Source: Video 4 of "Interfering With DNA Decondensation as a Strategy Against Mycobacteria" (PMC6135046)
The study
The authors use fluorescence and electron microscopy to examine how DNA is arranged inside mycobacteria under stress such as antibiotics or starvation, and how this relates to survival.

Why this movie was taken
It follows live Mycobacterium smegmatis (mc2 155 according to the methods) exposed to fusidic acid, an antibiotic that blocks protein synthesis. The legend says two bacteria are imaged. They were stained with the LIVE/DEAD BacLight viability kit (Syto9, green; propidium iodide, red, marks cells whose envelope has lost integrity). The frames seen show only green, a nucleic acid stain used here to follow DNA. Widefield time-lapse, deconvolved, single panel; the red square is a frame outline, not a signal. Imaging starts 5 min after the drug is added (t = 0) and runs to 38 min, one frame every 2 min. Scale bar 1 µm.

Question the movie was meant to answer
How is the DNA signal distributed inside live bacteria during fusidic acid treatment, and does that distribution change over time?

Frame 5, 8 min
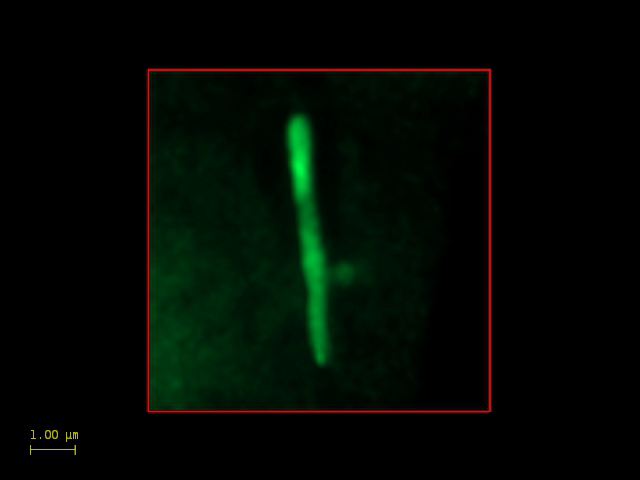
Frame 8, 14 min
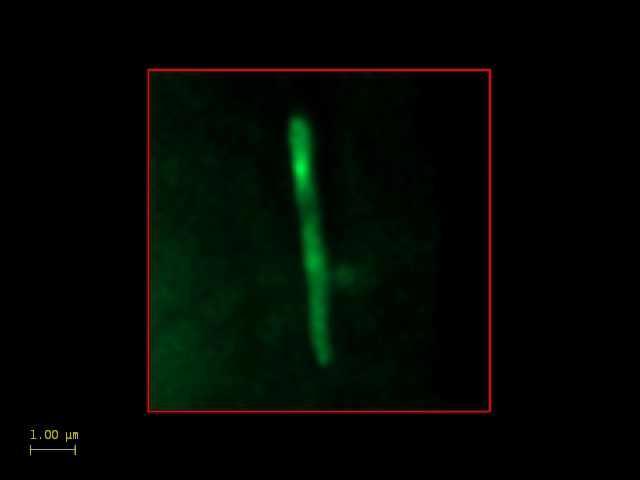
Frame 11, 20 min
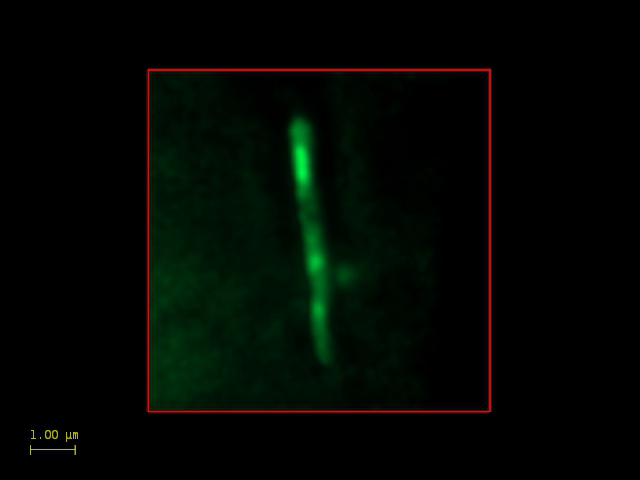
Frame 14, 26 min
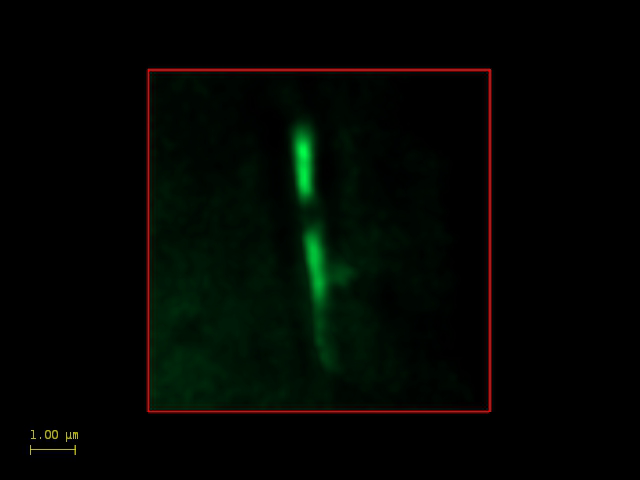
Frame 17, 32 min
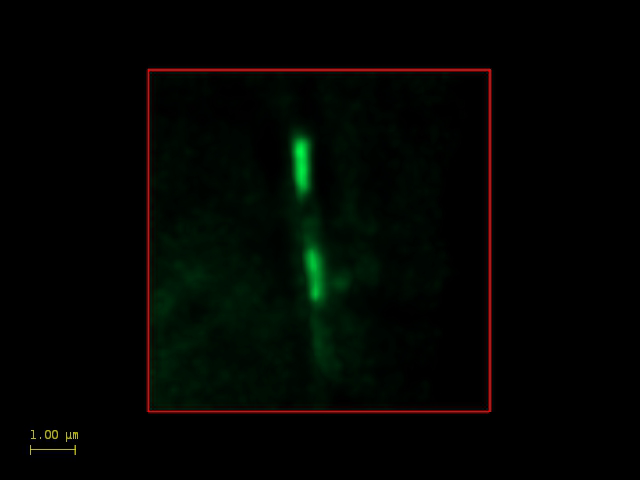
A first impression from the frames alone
Several clumps along the weaker nucleoid gather toward a stationary site and join. Seen: a maximum already present in the first minutes tightens without moving. A second focus nearer the pole is clear at 20 min, stays about 1 µm away at 22 min, is about 0.7 µm away at 24 min, and has merged into one rod by 26 min. A fainter shoulder on the gap side at 20 to 24 min becomes the other end of that rod, so there may be three domains and not two. Inference: one locus may be held, for example at an origin or another anchored region, while distal DNA is reeled in. Alternatively, two neighbouring chromosome copies may coalesce, or intensity may redistribute without any clump moving. Only three frames show the approach.

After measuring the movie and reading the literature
DNA clumps draw together in a drug-treated bacterium
In one mycobacterium whose protein synthesis was blocked, a bright DNA spot moved about half a micrometre in four minutes towards a spot that stayed put, and the two ended up side by side in one short rod; what drew them together cannot be told from the movie.

Fusidic acid stops mycobacterial protein synthesis, and the source paper shows that the DNA then draws together. The question is whether, in this movie, separate clumps travel to a fixed place and join.

The tests that limit the answer come first. The event is seen once, in 1 of 2 stained stretches and over two intervals; 0 of 5 tracked cells in Video 3 show it, though that movie may be too coarse. No movie carries a locus label, a copy count or an untreated time-lapse, so the cause is untested.

What is seen is fairly firm. A maximum present from the start keeps its place to about 0.1 µm through frame 13. A second focus lies 1.07 µm away at 20 min, 1.04 at 22 min and 0.73 at 24 min, and by 26 min both lie in one rod. Attached debris moves no more than 2 px meanwhile, so drift is excluded. Brightness simply shifting between fixed places was tested over a range of spot widths and by blending neighbouring frames; both fit frame 13 about twice as badly as a spot free to move. A lump of DNA probably did move.

Three details of the first reading change. The second focus is faintly present from about 10 min. The merger is incomplete, since two maxima remain in the rod to the end. The gap-side shoulder is too weak to establish a third domain.

The cause is less clear. The stretch shortens from about 3.0 to 0.93 µm, mostly from the polar side, which suggests contraction carrying the lump along. But an edge fitted without the focus retreats little while the focus moves, and smooth contraction fits poorly. Only uneven, lumpy contraction survives, and it is hard to tell from two chromosome copies coalescing. A held locus is possible, but a contraction's balance point also stays still, and in the other stretch the standing maximum splits into two. Deconvolution from 4-5 z-sections may exaggerate such bright ends.

The paper prints these frames in Supplemental Figure 4B, where the joining is visible, but its text describes only condensation and calls the mechanism not yet understood. The nearest result I opened is M. smegmatis under nalidixic acid, whose beaded chromosome shrinks into one or two patches in about 29 min. Nearby E. coli nucleoids can fuse when translation is blocked. What is left as new is the path of one lump in one cell.

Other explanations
1. Coalescence of two chromosome copies or lobes (about 0.25). For: two resolved lumps meet through a fading background, and nearby E. coli nucleoids can fuse under chloramphenicol. Against: two maxima persist after the meeting; copy number untested. It shades into the preferred reading.

2. A held locus with distal DNA reeled in (about 0.1). For: one maximum stays within about 0.1 µm while the other moves about 0.5 µm. Against: no locus label; a balance point of contraction also stays still; in the other stretch the standing maximum splits (1 of 2 stretches against).

3. Redistribution without a moving lump, or deconvolution making bright ends (about 0.15). For: only 4-5 z-sections 0.5 µm apart, frame maxima near 250 consistent with per-frame scaling, paired end-maxima in both rods, foci near the resolution limit. Against: fixed-site and blend models fit frame 13 two times worse than a free spot; the differently rendered Supplemental Figure 4B shows two blobs then one rod, though from the same data.

4. Stage drift: excluded for frames 9-14 by the debris. Focus drift: not testable, but would not move one spot alone.

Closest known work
Nearest: PMC6761567 (opened at matching passages). M. smegmatis HupB-EGFP time-lapse under nalidixic acid: the bead-like chromosome is replaced by one or two uniform patches, shrinking in about 29 min to about 30% of its size. Same organism and end state; different drug and label. Left as new: the path of one lump in one fusidic-acid-treated cell.

PMC6135046 (source, opened): same drug and organism, frames printed; does not say how small nucleoids join.

PMC12187137 (opened at matching passages): nearby E. coli nucleoids can fuse under chloramphenicol, well-separated ones typically do not. Same kind of event; different organism and drug.

PMC4488752 (opened): axial nucleoid compaction in E. coli under chloramphenicol in 10-20 min; cites van Helvoort 1996 on nucleoid fusion (original not opened).

PMC12009437 (abstract only): E. coli nucleoid collapse within 10 min of halting transcription and translation.

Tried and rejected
Drift as cause: rejected by debris tracking. Fixed-site switching and frame blending: poor fits over all widths tried. My own earlier reading that the focus rides the contracting edge: not upheld when the edge is fitted without the focus. Smooth contraction, uniform on each side: poor fits. Absolute brightening: unusable, as each frame peaks near 250. A Video 3 cell that seemed to merge two peaks under one global shift kept two peaks with local tracking and was dropped. Half-maximum gap and upper-edge calls were unstable in some early frames and were not used.

